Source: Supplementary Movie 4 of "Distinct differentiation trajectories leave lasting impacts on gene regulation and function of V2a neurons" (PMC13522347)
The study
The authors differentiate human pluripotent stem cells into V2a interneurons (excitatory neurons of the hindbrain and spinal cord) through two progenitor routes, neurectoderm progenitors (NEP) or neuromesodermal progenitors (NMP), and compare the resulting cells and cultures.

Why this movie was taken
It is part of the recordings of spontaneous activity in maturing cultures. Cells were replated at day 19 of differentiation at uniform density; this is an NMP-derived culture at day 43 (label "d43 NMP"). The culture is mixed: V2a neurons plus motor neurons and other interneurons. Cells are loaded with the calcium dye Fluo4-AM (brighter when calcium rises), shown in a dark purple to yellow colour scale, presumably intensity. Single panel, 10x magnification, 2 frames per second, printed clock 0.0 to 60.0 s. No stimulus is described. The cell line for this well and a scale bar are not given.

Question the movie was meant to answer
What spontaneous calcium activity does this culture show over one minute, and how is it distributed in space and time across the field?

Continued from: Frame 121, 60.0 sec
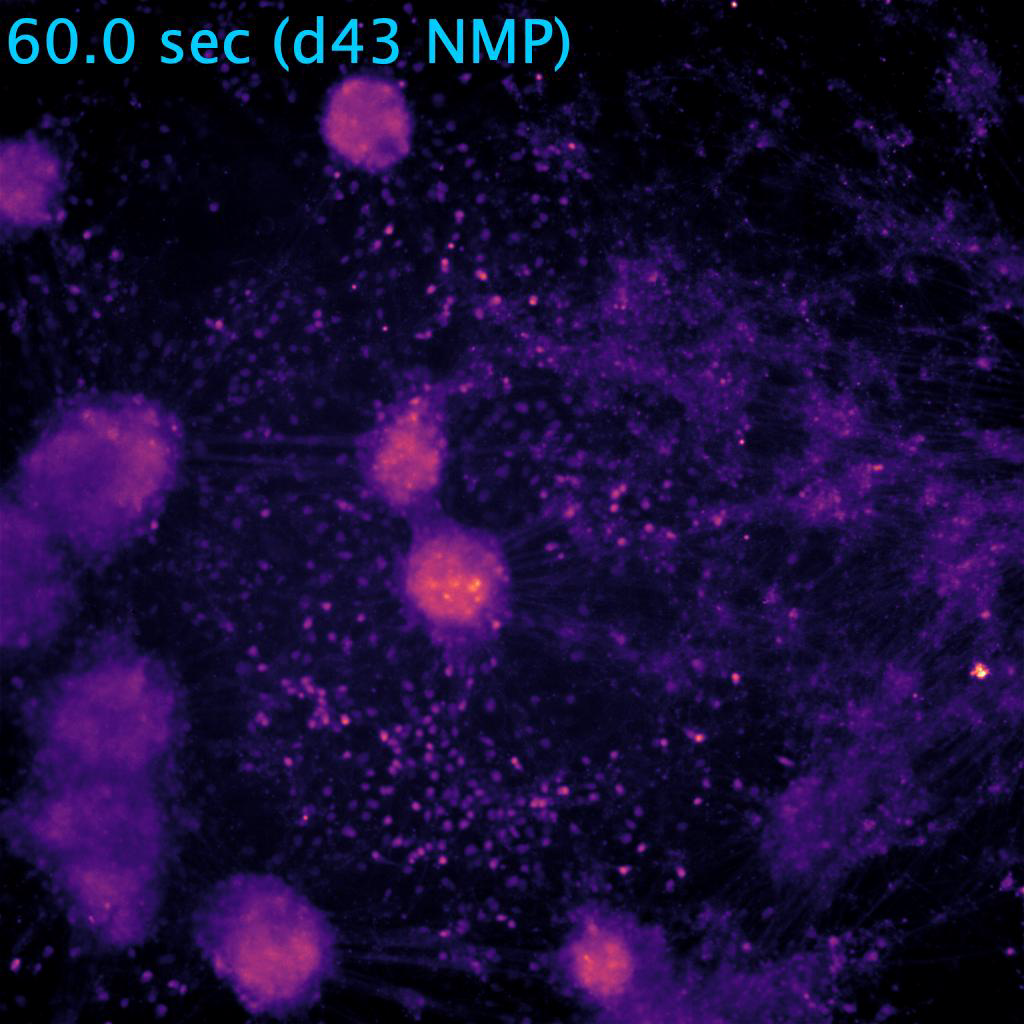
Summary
At day 43 these NMP-derived neurons form dense clusters, joined by probable axon bundles, within a lawn of single somata. The clusters work as one network. Calcium rises together across the field in five strong bursts, peaking near 2.5, 16.5 to 17, 30.0, 45.5 and 58.5 s, roughly 13 to 15.5 s apart. Two weak events, near 14 s and, only partial, near 41 s, precede the bursts at 16.5 and 45.5 s.

The bursts at 30.0 and 58.5 s begin as ramps of two to three seconds before all clusters jump within about half a second to a second; the burst at 45.5 s has a shorter foot. This fits recurrent glutamatergic excitation crossing a threshold, as in cultures with mouse hindbrain V2a neurons, whose bursts with motor neurons depend on AMPA receptors (PMC6811747). Bundles brighten too, as expected if axons carry the spikes. Calcium then clears steeply over one to three seconds and drifts to a plateau, while vesicle refilling and fading potassium currents probably restore excitability. Between bursts scattered cells fire. Resting signal falls steadily from 0 to 54.5 s, by similar steps in dim and bright regions, most simply through bleaching. The rise above rest stays similar from the burst at 16.5 s to the last; the first saturates, and this is a display scale, so amplitudes remain approximate.

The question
The culture shows repeated, field-wide synchronous bursts separated by quiet periods with sparse single-cell activity. The clusters take part most reliably; the lower-left ones barely join the weak events. Most lawn somata respond weakly or not at all, some fire with the clusters, a few follow each strong burst by about a second, and others fire independently. The movie answers this clearly for timing and extent: frames at 1.0 to 2.5, 16.0 to 17.0, 28.5 to 30.0, 44.0 to 45.5 and 57.5 to 58.5 s show recruitment, and 25.0 and 54.5 s show quiet. It answers only partly where bursts start. In the bursts at 2.5 and 16.5 s the central and bottom clusters, and somata right of the central pair, lead the left clusters slightly; in the slowly ramping ones the jump is nearly simultaneous. The movie does not identify V2a cells, prove synaptic coupling, compare NEP with NMP, or show how typical this one well is.

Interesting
First, the left cluster repeatedly lights along its rim and inner edge around a dimmer core. Active neurons may lie at the periphery, with progenitors or stressed cells inside, but poor dye entry or focus is equally possible. Confidence is low. A genetically encoded indicator with confocal sectioning, then staining for neuronal, progenitor and death markers, would test this.

Second, the weak events near 14 and 41 s each precede a full burst by about three to four seconds, whereas strong bursts are followed by about ten seconds of quiet. A failed ignition may spend too little vesicle supply to impose recovery, or may even facilitate the next attempt; cortical cultures with inhibition blocked show such closely spaced events, which their authors model with facilitation and slower adaptation (PMC3795681). Confidence is low from two examples. Hour-long recordings could relate burst size to the next interval, with and without faster vesicle depletion or blocked potassium currents.

Third, one soma beside the lower central cluster lights alone near 9 to 11, 24.5 to 27 and 53.5 to 57 s, and takes part in the strong bursts too. It may be intrinsically active and sometimes help ignition: two of the solo episodes lead into a ramp, the first does not. The firing is fairly certain, the role is not. Single-cell optogenetic stimulation or ablation, plus glutamate receptor blockade, would separate these.

